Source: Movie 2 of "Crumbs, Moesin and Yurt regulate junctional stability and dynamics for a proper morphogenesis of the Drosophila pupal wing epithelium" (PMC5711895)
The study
The authors examine what the Crumbs complex and the FERM-domain proteins Moesin and Yurt do in the Drosophila pupal wing, an epithelium whose cells pack into hexagons and then each form a hair. They use mutant clones and RNAi, with fixed staining and live imaging.

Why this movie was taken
To follow living wing cells lacking Moesin, at 28-30 h after puparium formation (the end of hexagonal packing). Δmoe is a null allele made by deleting most of the moesin coding sequence. Green is E-cad::GFP, which marks adherens junctions and so outlines the cells. The tissue is a mosaic: blue is most likely the clone marker (ubi-mRFP in the listed genotype, shown in blue), so cells without blue should be Δmoe and blue cells should carry normal moesin; the movie legend does not state this. Single panel, 31 frames; the printed clock runs 00:00 to 10:00, read as min:s, about 20 s per frame. Scale bar 5 µm.

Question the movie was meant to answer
How do the outlines and E-cad junctions of cells without Moesin look and behave over time, compared with their neighbours?

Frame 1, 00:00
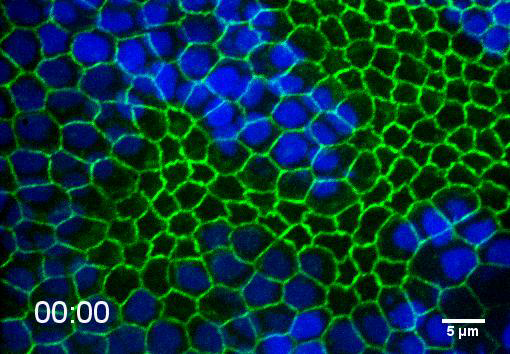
The pupal wing is a single-layered epithelium whose cells are held together near their apical surface by E-cadherin junctions coupled to actomyosin. By 28-30 h, normal wing cells have largely settled into hexagons with fairly straight, evenly tensioned borders, shortly before each grows a hair. Moesin, when active, ties cortical actin to the plasma membrane, so this mosaic asks whether cells lacking it can keep their apical shape and junctions in order beside normal neighbours.

The two populations already differ. Assuming the clone marker labels moesin-carrying cells, these have broad apical faces (typically about 17 µm²) and smooth, gently curved or straight borders. The unmarked, presumably Δmoe, cells have about half that area (8-9 µm²) and perimeters of about 12 rather than 16-17 µm, with irregular shapes and kinked junctions. E-cad::GFP is about a third brighter on those junctions, without gaps. Several marked cells at the clone edge bulge toward the mutant side. Marker strength varies, perhaps through gene dosage or nuclear depth, so a few large, weakly marked border cells are hard to assign.

Small apices with crooked borders could mean that mutant cells contract excessively or unevenly, or that their junctions are slack and compressed by larger neighbours. The denser E-cad is about what a similar amount per cell would give when packed into the shorter perimeter. One frame cannot separate these; whether the outlines fluctuate will help.

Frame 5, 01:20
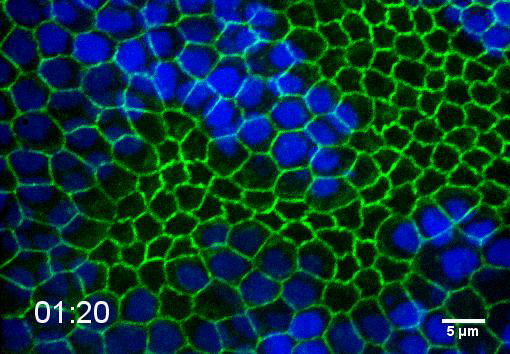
The presumed Δmoe cells keep reshaping their apical faces within tens of seconds while staying attached to one another. In the mutant strip between the marked groups, borders bend, straighten and kink again from one time point to the next. One small cell rounds toward a triangle and then broadens into a wider polygon. Over these 80 s a typical mutant apex gains or loses about 11% of its area.

Marked cells are not still either: they change by about 7%, whether at the clone edge or deeper in. At the edge, a long, straight border beside the mutant cells becomes shorter and more bent by 01:20. The marker image itself does not change through the movie, so only the E-cad outlines show how marked cells move. Some fluctuation is therefore normal in this tissue, and losing Moesin appears to raise it relative to the small apex rather than switch it on.

The motion argues against mutant cells being simply frozen in a compressed state. Uneven actomyosin pulling on a cortex poorly anchored to the membrane is a likely cause, but slack junctions buckled by neighbouring forces would look similar. E-cad::GFP remains continuous around the cells, and I see no clear neighbour exchange or cell loss, so adhesion holds while shape fluctuates.

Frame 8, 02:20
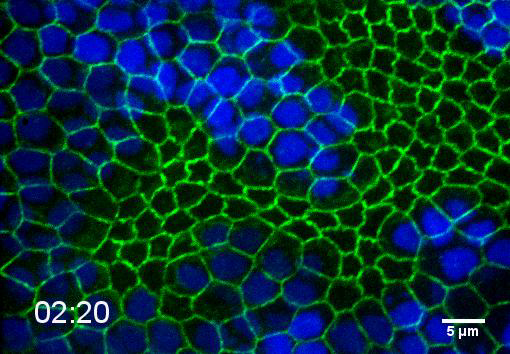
The presumed Δmoe cells go on remodelling their apices without any lasting contraction or expansion as a group. Over this minute, individual mutant borders kink and straighten between successive time points, and neighbouring cells change out of step. In the narrow strip between marked groups, a dome-shaped mutant cell flattens against the marked cells below it. Marked cells deeper in their own territory also shift: a typical apex in either population changes area by about 7% here, but changes above 15% are commoner among mutant cells.

At the strip's edge, the lower border of one large marked cell, initially angular, becomes a smooth convex arc toward the mutant side. A curved border implies unequal effective pressure across it. Either the mutant apices are compliant and yield to their neighbours, or their own actomyosin draws the border inward, so the shape alone cannot decide.

E-cad::GFP stays continuous, and I see no definite neighbour exchange. The junctions therefore appear to buckle and stretch while adhesion holds, probably because cortical forces are poorly balanced without Moesin.

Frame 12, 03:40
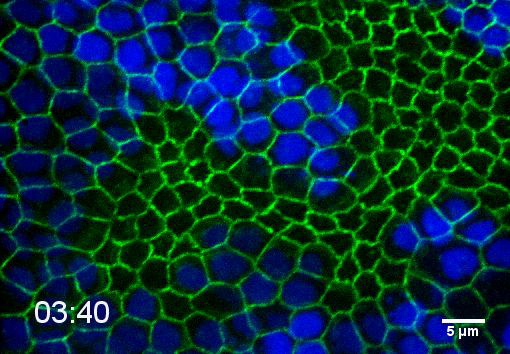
The presumed Δmoe cells still reshape out of step, and some apices now narrow steadily over several time points rather than only flickering. Beside the lower marked group, a squarish mutant cell tapers into a near-triangle, losing about 30% of its area (8.3 to 5.8 µm²), while the mutant cell next to it widens only slightly, so the loss is not simply handed to one neighbour. In the strip's other arm, an already small star-shaped apex shrinks to a tight, E-cad-bright ring (7.5 to 5.9 µm²), while a larger unmarked cell nearby broadens and rounds. Pulsed actomyosin contraction in the shrinking cell could do this, but so could passive squeezing; myosin is not labelled here.

The dome-shaped cell that flattened earlier bulges again by about 03:00, then becomes angular, so that flattening was reversible. In contrast, the marked cell's convex border toward the mutant side persists, suggesting a sustained mechanical imbalance at that edge. Marked cells away from it also change area, by about 7% against 8% for mutant cells, mostly without kinking. Cells remain attached, with no completed neighbour exchange or cell loss that I can identify.

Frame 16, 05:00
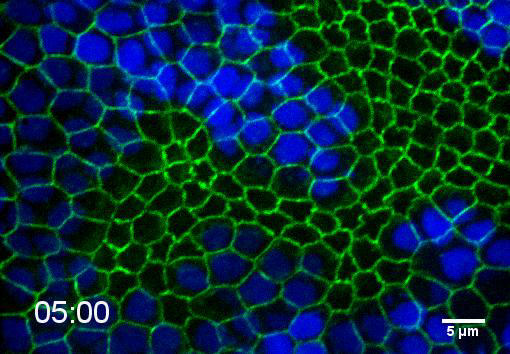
The presumed Δmoe cells keep widening and narrowing individually, and the small apices are not committed to closing. The tight, E-cad-bright ring changes outline, looking more open around 04:20 and ragged again by 05:00, but its area stays near 6 µm². It neither closes nor leaves the layer, which argues against a sustained contraction. Near the lower marked group, one mutant apex widens into a large rounded polygon (9.7 to 12.7 µm²), while an unmarked cell above the ring narrows from 14.0 to 10.5 µm². Farther along the strip, a flattened cell becomes taller and more evenly polygonal.

Across the clone, an area gain in one cell does not reliably accompany a loss in its immediate neighbour, so cells seem to fluctuate largely independently. Shape change that is unsynchronised and lasts about a minute fits intermittent actomyosin pulling with poor cortical support, though neighbours may stretch some cells passively. Around the ring, four small cells crowd toward almost a single meeting point, a configuration that can precede neighbour exchange, but I see no new contact resolve. E-cad stays brightest at these crowded corners, probably partly because junctions are packed together. Marked cells away from the clone change area too, by about 8% against 10% for mutant cells, with smoother borders.

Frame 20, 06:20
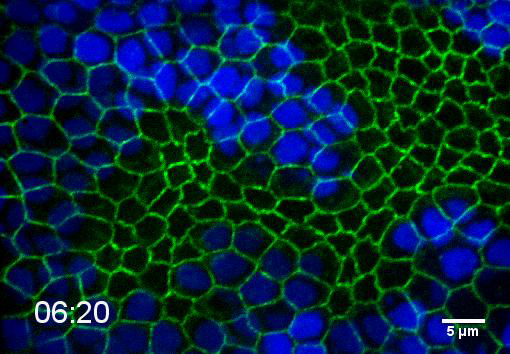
The presumed Δmoe cells keep changing apical area singly, and the crowded cluster opens in part without completing a neighbour exchange. By 06:20 one of its squarish apices has widened from 5.7 to 7.5 µm² between straighter borders. The ragged ring cell beside it can still be followed and stays small, near 6 µm², so no cell has left the layer there. The four cells still meet almost at one point, so the contact has neither re-formed nor swapped partners.

In the broad mutant area, one border folds into a sharp zigzag around 05:40-06:00 and then partly smooths. Folding suggests momentary excess length, as expected if tension falls or the neighbours push inward. It argues against uniformly high junctional tension, but not against contractile pulses elsewhere.

At the lower edge of this area, a marked cell's peaked border becomes a broad arc while the mutant apices above it look flatter. This second such bulge suggests that the pressure imbalance recurs at clone borders. The faded outlines at the tissue's upper margin are probably junctions leaving focus, not E-cad loss.

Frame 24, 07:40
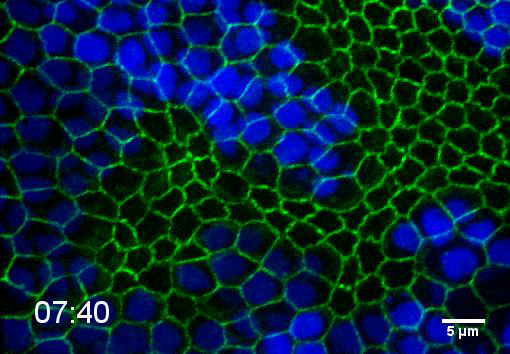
The presumed Δmoe apices keep opening and narrowing in turn, and these changes average out across the clone, with no net constriction. In the broad mutant area, the apex dented by its neighbour's folded border regains a convex outline over about a minute as that fold smooths, yet its area falls from about 8.8 to 7.5 µm². It therefore did not push the fold out by expanding; tightening of the border or of the cell itself fits better. A nearby apex shrinks to a small, star-like outline with crooked, E-cad-bright borders (7.8 to 6.4 µm²). A mutant cell below the upper marked group swells and rounds (10.6 to 13.3 µm²).

In the crowded cluster beside it, the former ring cell opens from 5.7 to 7.6 µm², and the cell next to it also widens, while the two cells across the meeting point narrow. The cluster is neither relaxing nor tightening as a unit. Myosin pulses are a plausible driver, but unlabelled here. One crooked border thins to speckles near its end by 07:20-07:40, perhaps from uneven E-cad or slight tilt, yet the cells stay attached and no neighbour exchange resolves.

Marked cells away from the clone change less, by about 5% against 9%, and the edge bulges persist. Outlines at the upper margin sharpen again, supporting a focus shift rather than E-cad loss.

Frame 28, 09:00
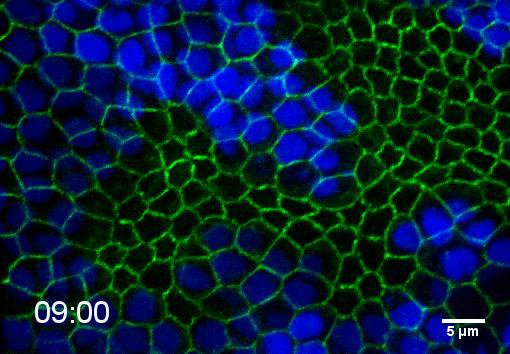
The presumed Δmoe cells still change apical area one by one, and the clearest gain is in the broad mutant area. There, a narrowed apex beside the marked group widens from 6.8 to 8.8 µm² and becomes squarish by 08:40-09:00. Nearby, a small apex whose border zigzags at 08:20 straightens that border without gaining area, staying near 6 µm²; smoothing a fold and opening an apex are thus separate events. Just below, a widening apex has an upper border that turns faint by 08:40-09:00. Stretching could dilute E-cad along it, though slight tilt would look similar. The star-like apex noted before keeps its crooked outline and size throughout, so some distortions outlast the roughly one-minute cycles I described.

Above the lower marked group, a mutant apex flattens progressively into a thin wedge against the marked cell's smooth arc. That fits a persistent pressure difference at clone borders, whether mutant cells yield or pull. In the strip, one apex of the crowded cluster again opens (6.2 to 7.7 µm²). Marked cells away from the clone change by about 5%, against 9% for mutant cells. I see no cell loss and no clearly completed neighbour exchange, though four mutant cells near the far edge of the broad area now meet almost at one point.

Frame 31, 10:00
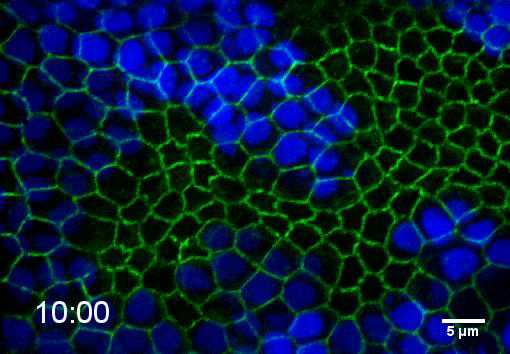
The presumed Δmoe cells are still reshaping as the movie ends, and one group of four has swapped neighbours. Near the far edge of the broad mutant area, two cells that had shared a short contact met their neighbours at almost one point by 08:40-09:00. By 09:20-10:00 they are separated by a new contact about half a micrometre long between the other two. The new contact is seen in only three time points, so it could still reverse. Rearrangement is therefore possible without Moesin, and it happens without a visible break in E-cad.

The star-like apex loses its dents over this minute and becomes house-shaped, but its area stays near 6.5 µm²; the apex just above it widens from 8.4 to 10.0 µm². Its border therefore straightens without the cell opening. Beside the marked cells, a rounded, unmarked apex becomes more angular as its upper border flattens and its long side straightens. Straightening suggests those borders have regained tension, whether through actomyosin pulling or stretching by neighbours.

At the tip of the upper marked group, the smooth convex border toward the mutant side becomes more angular by 09:40-10:00, so the pressure imbalance there fluctuates. Over ten minutes, the cells without Moesin retain adhesion and a constant total area, but not a stable individual shape. Weak coupling of cortical actin to the membrane would fit; without labelled myosin or tension measurements, excessive contractility and compliant junctions remain unresolved.

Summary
The pupal wing epithelium keeps its packing by balancing cortical actomyosin tension against E-cadherin adhesion; Moesin normally links cortical actin to the membrane. At 00:00 the unmarked, presumed Δmoe, cells already have apices of half the normal area (8-9 against about 17 µm²), with crooked, E-cad-bright borders, beside larger, smoother marked cells. From 00:00 to 10:00 the mutant apices narrow, widen, kink and straighten out of step, often over about a minute. One apex shrinks to a ragged ring of about 6 µm² by 03:40, stays small until 06:20 and reopens by 07:40. A border folded at 05:40-06:00 later smooths, and a star-like apex loses its dents by 10:00 without gaining area. Total mutant area stays constant within a few percent, so the clone shows no net constriction, although gains in one cell are not matched by losses in its neighbour. Marked cells fluctuate too, by about 5-8% of their area per minute or so against 6-11% in mutants, and those at the edge often bulge toward the clone. Adhesion holds and no cell is seen to leave; one exchange of neighbours among mutant cells resolves by 09:20-10:00. Poor cortical anchoring fits, but its mechanical consequence is not measured.

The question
The movie answers this clearly for outlines and junction continuity, and not for mechanism. If unmarked cells are Δmoe, cells without Moesin have perimeters of about 12 rather than 16-17 µm, less regular apices and E-cad about a third brighter than their neighbours, from 00:00 to 10:00. That brightness is about what the shorter perimeter alone would give. Their outlines fluctuate more relative to their size, but borders move only slightly farther than those of marked cells, so the constricted size is the stronger difference. E-cad forms continuous outlines without true gaps, unlike crb RNAi wing cells in the companion movie; brief faint stretches (07:40, 08:40-09:00) could be uneven E-cad or tilt. Steady dimming probably reflects bleaching, and the faded upper margin focus. In other fly tissues Moesin restrains actomyosin downstream of Crumbs (PMC4718732, PMC8282337), which favours excess contractility. Clone identity is inferred from an unchanging marker image, and neither myosin nor tension was measured.

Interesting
1. Marked cells bulge into the clone (00:00, 02:20, 06:20), and one bulge becomes more angular by 10:00. Mutant cells may pull harder or resist less. The curvature is clear, its cause uncertain. Laser cuts of borders within, outside and along the clone, with a myosin reporter, would help separate these.

2. Mutant junctions crowd toward shared corners. One meeting point in the strip stays four-way from about 05:00 to the end, whereas another, near the far edge of the broad area, resolves into a new contact by 09:20-10:00. Growth of new contacts may be slow rather than blocked. I am fairly sure of that one exchange, but it is short and late. Longer, faster volumetric imaging with automated tracking could count exchanges in both genotypes.

3. Mutant apices are small without progressively constricting here, so they may have shrunk earlier, or the cells may be taller or basally wider. The size difference is clear, its origin a guess. Three-dimensional membrane imaging from earlier stages would compare cell volume and height, and Moesin rescue would test reversibility.

